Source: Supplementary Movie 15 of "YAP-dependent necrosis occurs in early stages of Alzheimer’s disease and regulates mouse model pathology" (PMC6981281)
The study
The authors examine neurons in Alzheimer's disease models, including human neurons grown from iPS cells genome-edited to carry the APP KM670/671NL mutation, and test whether S1P or an AAV carrying YAPdeltaC, a neuronal form of the co-transcriptional factor YAP, changes what the cells do.

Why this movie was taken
It belongs to a set (Movies 13-18) comparing normal, heterozygous and homozygous mutant neurons in the AAV-YAPdeltaC experiment. From the order of the set, this is probably the homozygous mutant without YAPdeltaC (untreated or given the empty control AAV); the caption available is cut off, so genotype and treatment are not certain. Live cultured neurons, single panel. Red: ER-Tracker Red, the endoplasmic reticulum. Green: BTA1, intracellular amyloid-beta. The grey background appears to be a transmitted-light image. The methods give a x60 magnification and one image every 30 min for 48 h; this file has 33 frames, so it probably covers only part of that. No clock or scale bar is visible in the frames shown.

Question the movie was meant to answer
How do cell shape, the ER and the amyloid-beta signal behave over time in these neurons?

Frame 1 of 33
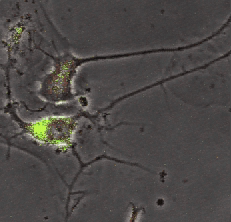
These cultured neurons, probably human iPS-derived and carrying the Swedish APP mutation, each depend on a cell body that makes and folds protein in the ER and supplies long neurites. APP matures through the ER and Golgi. In other work, the Swedish change makes it a better substrate for β-secretase, raising amyloid-beta output, some of which stays inside the cell. YAPdeltaC supports TEAD-dependent transcription, and losing that support has been linked to a slow necrosis in which the ER balloons. The movie can test whether amyloid load, ER swelling and collapse go together in one cell.

At the start, the two central neurons look structurally intact, with compact somata and continuous, branched neurites. They differ sharply in amyloid load. One packs BTA1 signal into the cytoplasm on one side of a relatively clear, probably nuclear area containing a dark nucleolus-like spot, with less around the rest of the soma. That would fit build-up in perinuclear ER, Golgi or endolysosomes, though BTA1 alone cannot say which. Its neighbour holds only scattered puncta among weak ER-Tracker signal. Neither soma shows an obvious ER balloon, so the heavy amyloid load here precedes any visible collapse. A third, granular cell nearby, also BTA1-positive, may already be unhealthy.

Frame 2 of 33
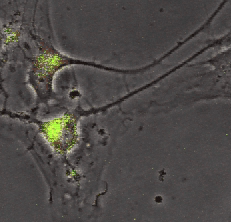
Both central neurons are reshaping their cell bodies while staying attached to their long neurites, which points to active cytoskeletal remodelling and changing tension rather than collapse. The upper soma has shifted and spread into a tapered form, and its thick neurite now bows. The heavily loaded neuron has gone from elongated to triangular and no longer shows its branched lower neurite, which it has probably withdrawn. Flat, veil-like cell sheets now lie below it and beside the long neurites. These may be non-neuronal cells moving in and pulling on the neurons, though their identity is uncertain.

BTA1 signal has risen more than twofold in the upper neuron, clustering near the neurite base, beside a clearer, probably nuclear area. Real amyloid-beta accumulation is possible, but the granular cell nearby brightens too and the loaded neuron edges up, so dye uptake or display scaling probably contributes to a rise shared by all three. The loaded neighbour keeps its dense one-sided pool as it reshapes, suggesting a stable perinuclear store. ER-Tracker remains weak, with no ER balloon.

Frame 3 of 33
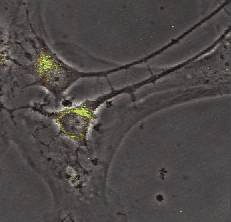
Both neurons are reorganising their interiors, with the BTA1-positive compartments and the nucleus changing places inside each soma. In the heavily loaded neuron, the dense pool has left its former side and become a narrow crescent near the thick neurite's base, while thinner signal rings a broad clear area with nucleolus-like spots. My earlier "stable" store was therefore too strong: it stays perinuclear but is mobile. Microtubule motors repositioning Golgi or endolysosomes, or the nucleus turning or sliding, could do this. Moving compartments alone cannot explain that the whole soma's BTA1 signal has fallen by more than half, while the upper neuron lost only about a fifth. A soma turned or flattened so that its store lies less deep is one explanation; real loss of amyloid in one interval is another, less likely one.

The upper neuron has made the opposite shift, its BTA1 cluster now lying away from the neurite with the probable nucleus between them. Its bowed neurite has straightened, and fine cross-bridges link it to its neighbour's, consistent with renewed tension. The loaded cell's clear area has enlarged, but the nucleolus-like spots favour a flattened nucleus over an ER balloon.

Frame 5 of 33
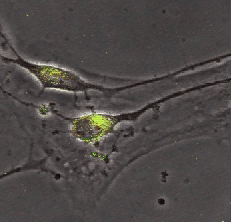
Both neurons are drawing in their cell bodies and aligning them with their long neurites. The upper soma narrows from a broad polygon to a spindle stretched between processes at both ends, while its neighbour goes from triangular to oval and no longer shows most of its fine lower branches. Brighter phase edges suggest thicker, less spread somata, as expected if actomyosin tension rises or side adhesions release.

The loaded neuron's BTA1 pool, thinned to a ring midway, returns as a broad mass at the thick neurite's base, with the probable nucleus displaced to the opposite side. Both neurons dimmed and recovered together, in BTA1 and ER-Tracker alike, while debris on the bare substrate stayed equally sharp. A shared change in cell height, dye or display is therefore likelier than clearance followed by new production, and a drift of the whole focal plane is unlikely. The clear area has not kept growing, which further argues against an ER balloon. BTA1-positive bodies outside the somata could be cell fragments, perhaps partly from the granular cell.

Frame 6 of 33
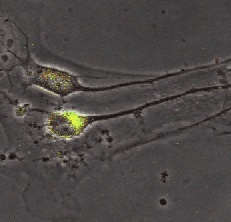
The loaded neuron's soma has shifted by roughly half its length away from its thick neurite, which has straightened and stayed continuous. Debris on the bare substrate has not moved, so this is real displacement. The BTA1-positive body on its opposite process and particles beside the soma and neurite moved in roughly the same direction, suggesting that the flat sheet beneath is carrying the neuron as it moves, rather than the neuron only crawling. The sheet's folded, vacuole-bearing region and edge have also rearranged.

The upper neuron moves less and becomes blunter at its far end, where its stout process is no longer evident beside a spreading flat cell. Its lower side is drawn to a point at a cross-bridge, consistent with local pulling.

BTA1 compacts into a brighter mass at the loaded neuron's neurite base, with more ER-Tracker overlap, while the upper neuron's signal becomes diffuse and dimmer. These opposite changes make a shared focus shift less likely here, though local height could contribute. The probable nucleus remains distinct, with no clear ER balloon.

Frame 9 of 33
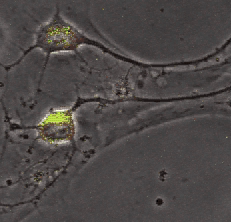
Both neurons are still actively remodelling, and the upper one is probably being drawn away by the flat cells beneath it. Its soma roughly doubles its distance from its neighbour, which mostly holds its place, while going from spindle to rounded to many-cornered, with a process at each corner. Its short lower branch, briefly splayed at the tip, becomes a long thin process, as if extending or being drawn out as the soma retreats. The sheet's free edges now curve inward, and the upper neurite bends along one of them. That fits contractile tension in the sheet, though I cannot separate it from the neurons' own pulling. The loaded soma shortens and hangs from a kinked but continuous neurite.

Its BTA1 pool shifts early from the neurite base to the side facing the upper neuron, then stays there and broadens into a cap, with the nucleus opposite. Organelle repositioning or soma rotation could explain this. The upper neuron's signal brightens briefly and then falls back to where it began as the soma changes shape, so it fluctuates with no net gain or clearance. Neither soma shows an ER balloon.

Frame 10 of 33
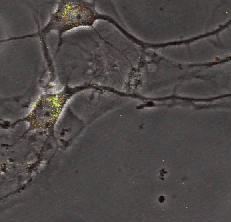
The flat sheet is pulling back, and the neurons riding on it are moving with it. Its edge has withdrawn to the loaded neuron's neurite, leaving bare substrate, a dark remnant and thin strands, while debris on the substrate stays put. Both somata shift away from that bare area. The upper neuron's long lower process is now a short, thick stub, so it has retracted or detached; last interval's extension did not last.

A thick process with sparse BTA1 puncta now reaches the loaded soma, ending in a phase-bright region against it. It could be a neurite or a migrating cell; it crosses the upper neuron's process and its origin is out of view.

The loaded neuron elongates, and its BTA1 cap breaks into a smaller patch near the neurite base with puncta around the nucleus. Its signal falls by about half while the upper neuron's falls by about a fifth, so dispersal of perinuclear compartments is plausible, but a flatter soma would also look dimmer, so this does not establish clearance. Nucleolus-like spots remain distinct, with no ER balloon.

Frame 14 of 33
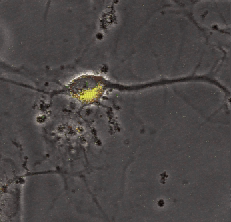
The loaded neuron has re-gathered its amyloid store while its cell body travels, so last interval's scatter was a temporary rearrangement, not clearance. BTA1 first condenses near the neurite base, then settles on the side facing the granular, vacuole-filled cell material and brightens into one dense mass opposite the nucleus. ER-Tracker overlap is now stronger there, consistent with ER packed around or within this region, although the more compact, probably thicker soma could raise both signals without new amyloid. The distinct nuclear area gives no sign of an ER balloon.

The soma first moves toward the upper neuron, which leaves view, then reverses its course and advances along its long neurite's axis as the vacuolated material follows. The neurite is pulled taut and then curves again without breaking, as expected if tension rises and eases. Retreating flat cells and the neuron's own contractility could both contribute. The thick process that reached this soma is gone almost at once, so its contact was brief.

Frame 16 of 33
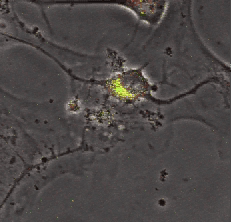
The loaded neuron's soma keeps advancing along its thick neurite, quickly at first and then more slowly, and is probably being carried by the flat cells. The neurite ahead goes from nearly straight to a slack bend, whereas a neurite hauling the soma forward should stay taut. The trailing process lengthens and bows. The granular material above moves in against the soma and the vacuolated material follows, as expected if the sheet is gathering inward.

As the soma changes from spindle to compact and many-cornered, its BTA1 pool shifts toward the trailing process and becomes a crescent around the probable nucleus. ER-Tracker overlap in the pool weakens while ER-Tracker remains around the rim, so last interval's stronger overlap was not lasting. ER and amyloid-bearing compartments may be separating, though focus or dye changes could contribute. The nucleolus-like spot, clear midway, is now obscured, but there is no convincing ER balloon.

A neuron-like soma with scattered BTA1 and ER-Tracker puncta enters above, possibly the upper neuron returning.

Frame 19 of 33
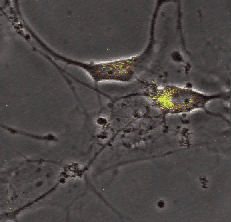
The two neurons pass close to each other and then part, each sliding along its own processes. The upper one, probably the returning neighbour, comes down beside the loaded soma, then stretches away from it between two thick neurites. The loaded soma stays compact at first, then lengthens into a spindle and advances along its thick neurite, which has lost its slack bend. The taut neurite weakens my earlier view that the soma is only carried: neurite pulling now probably contributes. Still, a debris clump nearby, fixed until now, shifts the same way, so flat cells are probably pulling too.

The BTA1 crescent swings around the nucleus and gathers at the trailing process's base, with scattered puncta around the nucleus. This fits a mobile perinuclear store under the changing load, not net gain or clearance. A small ER-Tracker-positive projection appears and is quickly lost. The nuclear area and nucleolus-like spot stay distinct, so heavy amyloid still coexists with an intact, motile neuron without an ER balloon.

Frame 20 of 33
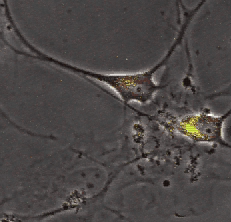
Both neurons have been carried the same way over this interval, keeping roughly similar spacing, while the granular material between and beneath them moves broadly with them. A thin process end elsewhere stays put, which argues against a simple field shift and for flat cells dragging this group, with the neurons' own traction reshaping each soma. The loaded neuron's trailing process loses its bend and now runs nearly straight past the upper soma. The upper neuron is drawn into a polygon, its two neurites above replaced by one branched shaft, perhaps by bundling. The loaded soma shortens, with a concave leading edge between two diverging processes, as expected under divided tension.

The loaded neuron's BTA1 store stays at the trailing pole as a crescent around the nucleus, with ER-Tracker overlap at its margin. The upper neuron's BTA1 puncta become sparser, possibly from spreading. Distinct nucleolus-like spots in both argue against ER ballooning.

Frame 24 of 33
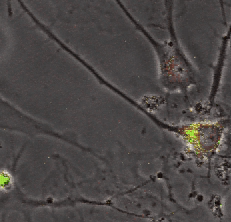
Tension along the neurites now dominates, and the shared drift noted earlier breaks up. The two somata first close up by about a fifth, then move apart again, regaining most of that distance without going clearly beyond it. The upper soma is drawn toward its converging neurites and compacts, then travels on, spreads and loses its bright phase edge, as expected for a cell that flattens. The loaded neuron compacts midway and ends close to where it began. Its trailing process bends and then straightens without breaking, so its shaft still bears load. A flat cell with a large oval nucleus and several nucleolus-like spots passes beneath, without visible BTA1 or ER-Tracker signal; it supports non-neuronal cells in the sheet, and its missing ER signal shows that thin cells fall below the display threshold.

The loaded neuron's BTA1 store stays at that process's base, going from a dense oval to a smaller core with less ER-Tracker overlap. The upper neuron's BTA1 patch almost disappears late, while some ER-Tracker persists. The loaded cell's total signal barely changes at that moment, so general dimming or scaling to the bright body now entering is a poor explanation; flattening of the upper soma is likelier, and clearance is not shown. That rounded, strongly BTA1-positive body may be a dying cell. The loaded cell's clear area looks rounder with a sharp ER-Tracker rim, but its internal texture and nucleolus-like spots still favour a nucleus over an ER balloon.

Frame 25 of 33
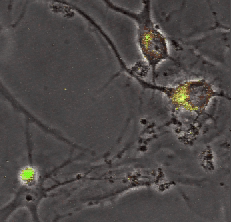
The sheet is again moving this group of neurons, and the upper soma has rounded up rather than staying flat. Both somata and the granular clump between them shift broadly the same way, while the rounded BTA1-positive body and the network under it move differently, so this is local cell traction, not field drift. The loaded neuron's trailing process, straight before, now arcs along the sheet's curved free edge and kinks where a fine strand joins it, as expected if the sheet pulls it sideways. The thick process that ended above the loaded soma is no longer there.

As the upper soma compacts, its BTA1 patch reappears beside the nucleus near the neurite base, at the strength it had before it flattened, so its fading was a passing effect of cell thickness, not clearance. The loaded neuron keeps its store at the trailing pole, now broader with more ER-Tracker overlap. A pale bulge beneath it lacks clear BTA1 or ER-Tracker signal. That alone does not exclude a balloon, because balloons in this study's untreated homozygous neurons are themselves pale and nearly free of signal inside; but those are smooth, sharply bounded spheres, and this is an irregular, bright-edged patch, more like a bleb or flat-cell material. The nuclear area is not clearly larger, so ER ballooning remains unsupported.

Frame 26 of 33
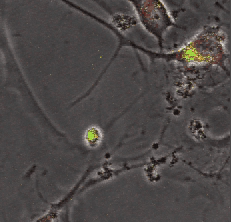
The two neurons are still moving with the gathering sheet, while tension along their processes reshapes each soma. Both shift away from the lower network together with the granular material, but that network moves less in places, which still favours local traction. The loaded soma goes from rounded to a wedge tapering into its trailing process. That process is now drawn to an angle where a thicker, longer side branch leaves it. This could be the fine strand seen before, either extending or being pulled out.

The loaded neuron condenses its BTA1 store into a denser core at the process base, with ER-Tracker overlap mainly around it, as repositioned perinuclear compartments would do. The upper neuron's patch thins to puncta as its soma lengthens, but part of that soma is now out of view, so clearance is not shown. The pale bulge is no longer distinct, which weakens a persistent bleb. The rounded BTA1-positive body has travelled far, suggesting loose attachment. Nucleolus-like spots remain, without a clear ER balloon.

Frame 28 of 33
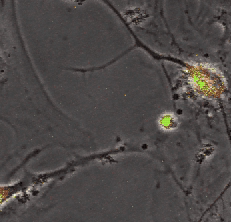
The loaded neuron is rounding up as the sheet gathers granular material against it. Its soma goes from a wedge to a blunt polygon to an oval with a broad bright phase edge, so it is probably thicker and less spread. Its process shortens its visible bend but stays continuous, while the free-ended side branch swings wide, consistent with changing tension along curved, sheet-bounded bare areas.

The BTA1 store first leaves the process base for the side facing the granular clump, then breaks into two small cores with signal and ER-Tracker spread across the soma. The rounded BTA1-positive body stays bright, making general dimming unlikely; perinuclear compartments may be dispersing, though a thicker soma would superimpose them with ER. The nucleus, clear midway, is now partly obscured. Rounding could be early distress, but no ER balloon is seen.

The rounded body keeps travelling, now toward this neuron, supporting loose attachment. The upper neuron's soma has left view, and another BTA1- and ER-Tracker-positive soma is entering opposite.

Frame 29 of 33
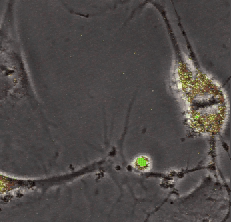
A cell in the loaded neuron's place now looks as if it is in mitosis. A dense dark bar, probably condensed chromosomes lined up at metaphase, crosses it at right angles to its long axis. Cytoplasm still encloses the bar's ends, which argues against a simple gap between two cells. Clear zones on either side lack BTA1 and ER-Tracker signal, as expected if a spindle excludes membranes. No intact nucleus or nucleolus-like spots are evident, consistent with nuclear envelope breakdown.

If this is the loaded neuron, last interval's rounding and obscured nucleus were probably entry into mitosis, and its BTA1 cores have broken into puncta mixed with ER-Tracker. Golgi and perinuclear vesicles disperse this way in mitosis. Identity is uncertain, however: the BTA1-positive area is nearly twice last interval's, with about 1.6 times its signal, whereas mitotic rounding should make a cell more compact. The upper neuron, recently out of view, may overlap it, since two thick processes now converge on one end, or a larger flat cell may have rounded up here.

The cell keeps processes at both ends, as some neural progenitors and glia do. It may therefore not be a postmitotic neuron, though abnormal cell-cycle re-entry is possible. A fold or vacuole remains an alternative; separating chromosomes would settle it. The clear zones are not evidence of ER ballooning.

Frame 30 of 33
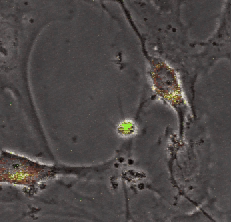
The cell in view is now in an interphase-like state. The dark bar and flanking clear zones are gone, replaced by an oval nucleus with a nucleolus-like spot and an ER-Tracker rim. The labelled soma covers about 40% of last interval's area, with roughly a quarter of its BTA1 and a third of its ER-Tracker signal. Mitotic exit, with envelope and nucleolus reforming in one daughter, would fit the smaller size, but equal sharing would leave about half the signal, so a thinner soma or a second cell that has left the overlap is also needed. No chromosome separation or cleavage was caught, and no sister is identifiable: the other labelled soma was already entering beforehand. Division therefore remains unproven; a transient fold or compaction is still possible.

BTA1 puncta lie mainly in one modest pool at the lower pole, beside the process, with ER-Tracker overlap. Golgi and endolysosomes regroup this way after mitosis, so if this is the same cell or its daughter, part of the store has reassembled.

The flat sheet's edges now bow around a rounded bare area, and the soma has shifted toward it. The second soma, entering opposite, spreads with BTA1 clustered beside its probable nucleus. Neither shows an ER balloon.

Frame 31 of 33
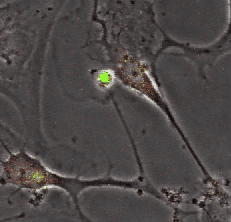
The BTA1-positive cell is being stretched as the sheet on either side of it draws apart. Its soma has moved away from the granular clump while the clump shifts the opposite way. The process between them has roughly doubled in length and become straight and thick, drawing the soma into a cone, while a speck on the bare substrate stays put. Traction by the sheet and by the process itself could both contribute. Some spreading after mitosis is also possible, but no sister is identifiable.

Its lower BTA1 pool has dispersed into sparse puncta, leaving mainly ER-Tracker in the tapered base. The regrouping seen last interval was therefore brief; with the rounded body still intensely BTA1-positive, general signal loss is unlikely, but flattening could dilute the store, so clearance is not shown.

That rounded body now lies against the soma beside a thin strand, without evidence of engulfment. The second neuron-like cell comes further into view with a compact soma, but its BTA1 cluster is smaller and dimmer. Neither cell shows an ER balloon.

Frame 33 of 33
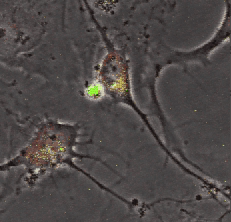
The BTA1-positive cell rebuilds its perinuclear store, so the dispersal in my last note was temporary rather than clearance. Its stretched cone first shortens into an oval, with a bright BTA1 patch between the clear nucleus and the lower process. It then elongates, and the patch broadens with more ER-Tracker overlap, as expected if amyloid-bearing compartments regroup among ER, though changing soma thickness may contribute. The lower process, straight at first, gains a bend without breaking, suggesting eased or redirected tension.

The second neuron-like cell spreads so thinly midway that BTA1 and ER-Tracker both almost vanish, while the first cell brightens. It then moves closer, and both signals return, BTA1 as scattered puncta; its thick process is replaced by a thinner one and several short projections. Soma thickness alone can evidently hide and restore the signal. The rounded BTA1-positive body separates slightly, then touches the first soma again without visible engulfment.

Division remains unproven. The recording ends with amyloid-bearing, motile, intact cells that have distinct nuclei; neither ER ballooning nor collapse was seen in the cells while in view.

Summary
Times assume 30-min frames from 0 h; 33 frames is also what every third image of a 48-h series would give, so they could be three times longer. In these cells, probably APP-mutant iPSC-derived neurons, amyloid-beta sits in mobile compartments around the nucleus, while processes and flat cells pull on the soma. At 0 h (frame 1), one soma holds dense, one-sided BTA1 signal and its neighbour only puncta. By 1.5 h (frame 4) the loaded cell's signal has dropped to about a quarter, then partly recovers. By about 4 h (frame 9), the upper neuron has moved away as the sheet's free edges curve inward, and the loaded cell's store forms a cap opposite the nucleus. From 4.5 to 9 h (frames 10-19), this store scatters, regathers and swings around the nucleus as the soma moves. At 13.5 h (frame 28), the cell rounds and its store breaks up; at 14 h (frame 29), a dark bar resembling a metaphase plate crosses a cell in its place, with nearly twice the labelled area. By 14.5 h (frame 30), a much smaller soma, perhaps the same cell or a daughter, has a distinct nucleus. At 16 h (frame 33), its BTA1 patch is again perinuclear, though weaker than at the start.

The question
The movie answers partly. Cell shape changes continually between spindle, polygonal and rounded, without visible collapse (frames 1, 9, 19, 28, 33). Amyloid-beta signal repeatedly gathers and scatters beside the nucleus, and falls relative to ER-Tracker, the ratio in the loaded soma going from about 1.2 to 0.7 by frames 20-28. Dye loss, bleaching and uncertain identity prevent calling this clearance; flattening alone nearly erased and then restored the signal in two cells (frames 23-25, 31-33). ER-Tracker stays around the nucleus, variably overlapping BTA1. In the study's movie of untreated homozygous neurons, a smooth, pale sphere almost free of signal swells from the soma and persists; nothing like it appears here, and the clear areas usually contain nucleolus-like spots. Thus heavy amyloid can coexist with intact cells for hours. Few cells, an uncertain time base, and uncertain genotype and treatment mean this movie cannot test YAPdeltaC or exclude later necrosis.

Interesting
First, a cell in the loaded neuron's place may divide (frames 28-30). It could be a progenitor or glial cell, or a neuron re-entering the cell cycle; in cultured neurons given amyloid-beta, such re-entry was aborted before division, with massive degeneration [PMC6407038]. Confidence is moderate for mitosis, low for its being the loaded neuron, because area nearly doubles and two cells may overlap, and low for completed division, because no sister was seen. Live H2B imaging at 2-5 min intervals with a membrane label, then staining for phospho-histone H3, MAP2, SOX2 and GFAP, would test this.

Second, BTA1 gathers on one side of the nucleus and scatters reversibly (frames 9, 10, 14, 19, 30-33). Much of it may lie in Golgi or endolysosomes rather than bulk ER; in other work APP moves from Golgi to lysosomes, where the Swedish mutation speeds its processing [PMC4237969]. Confidence is high for redistribution, low for compartment. Golgi, LAMP1 and centrosome markers with z-stacks, plus brief nocodazole or dynein inhibition, would test this.

Third, a rounded BTA1-bright body travels and finally touches a soma (frames 24-33). It may be a dying cell or fragment carrying amyloid to neighbours. Confidence is moderate for loose attachment and low for transfer, as no engulfment was seen. Annexin V and propidium iodide, with labelled donor cells, would test both.

